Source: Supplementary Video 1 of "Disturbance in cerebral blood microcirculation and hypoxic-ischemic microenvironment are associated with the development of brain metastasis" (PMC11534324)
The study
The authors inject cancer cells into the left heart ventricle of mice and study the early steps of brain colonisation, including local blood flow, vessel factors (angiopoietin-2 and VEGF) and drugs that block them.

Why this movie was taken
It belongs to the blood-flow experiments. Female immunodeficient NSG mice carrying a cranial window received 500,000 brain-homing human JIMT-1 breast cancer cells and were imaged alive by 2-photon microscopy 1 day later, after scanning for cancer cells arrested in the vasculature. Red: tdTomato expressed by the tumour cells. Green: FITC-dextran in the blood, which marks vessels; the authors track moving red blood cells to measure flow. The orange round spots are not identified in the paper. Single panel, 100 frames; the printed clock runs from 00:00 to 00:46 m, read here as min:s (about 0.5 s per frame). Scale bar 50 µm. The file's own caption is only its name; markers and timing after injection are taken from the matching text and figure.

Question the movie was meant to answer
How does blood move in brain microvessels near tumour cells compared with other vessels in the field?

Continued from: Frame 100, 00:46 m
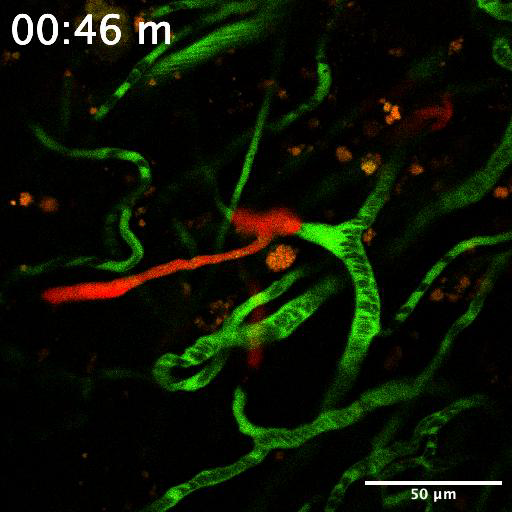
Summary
One day after injection, arrested JIMT-1 cells act as local plugs in a capillary bed that otherwise keeps flowing. FITC-dextran marks plasma, and red cells show as dark shadows. From 00:00 to 00:46, the main tdTomato-positive cell neither moves nor changes shape, and no visible red cell enters the plasma stub against it. Red cells keep respacing in the two open arms of the adjoining junction, so blood probably passes between the arms and bypasses the plug. A hooked stub near a dimmer, deeper tumour strand also stays free of red cells, probably because that cell blocks its continuation.

Elsewhere, red cells and plasma alternate from view to view. The tortuous capillary is really two limbs that meet at a deeper vessel and flow in opposite directions relative to it. The dark cores in its lower limb are probably one or a few red cells drawn out by the scan, not long trains. The looped capillaries crossing the deeper strand stay perfused. At the main cell's far end, red-cell-sized gaps appear at the contact four times, for example at 00:36, and once beyond it, so that vessel probably runs past the plug.

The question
Red cells are absent from the two blind segments meeting tumour cells, but they keep moving in nearby open vessels. The contrast is clear throughout: the stub beside the main cell is always clear, while red-cell stacks change in the adjoining branch. The slant that the raster gives to moving red cells suggests minimum speeds of about 0.5–0.7 mm/s in a looped limb crossing the deeper strand, 0.3–0.4 mm/s in the hooked stub's parent vessel, and 0.3–0.6 mm/s in vessels farther away. These ranges overlap, and averages of 0.66–0.99 mm/s are reported for capillaries in atherosclerotic mice (PMC6716780). The movie therefore shows no clear slowing of open vessels beside tumour cells, but calibres differ, the branch beside the main plug could not be measured this way, and there is no pre-arrest recording.

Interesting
First, the main stub is filled with dextran but excludes red cells. Its plasma may be nearly stagnant, which could lower local oxygen delivery and let secreted factors accumulate. The exclusion is clear; the consequences are guesses. Photobleaching dextran in the stub and timing its recovery would measure exchange, and an oxygen-sensing probe would test hypoxia.

Second, the main tumour cell has an extension about 80 µm long, with no dextran-filled channel visible around it. It may be moulded by a branching capillary, or have begun to leave the vessel; more than one cell is possible. I am moderately sure it is intravascular. An endothelial label, a nuclear marker and a z-stack over following days would distinguish these.

Third, the tortuous capillary's two limbs carry different shares of red cells: dark shadows occupy about 43% of the lower limb's lumen over time and about 20–26% of the upper one's. Unequal partitioning at capillary branch points is known from mouse cortex (PMC6750893), and it need not involve the plugs. I am fairly confident of the difference, not its cause. The switching from view to view is no more clustered than chance. Fast line scans before and after arrest, with tumour-free controls, would test whether plugs shift red cells between branches.

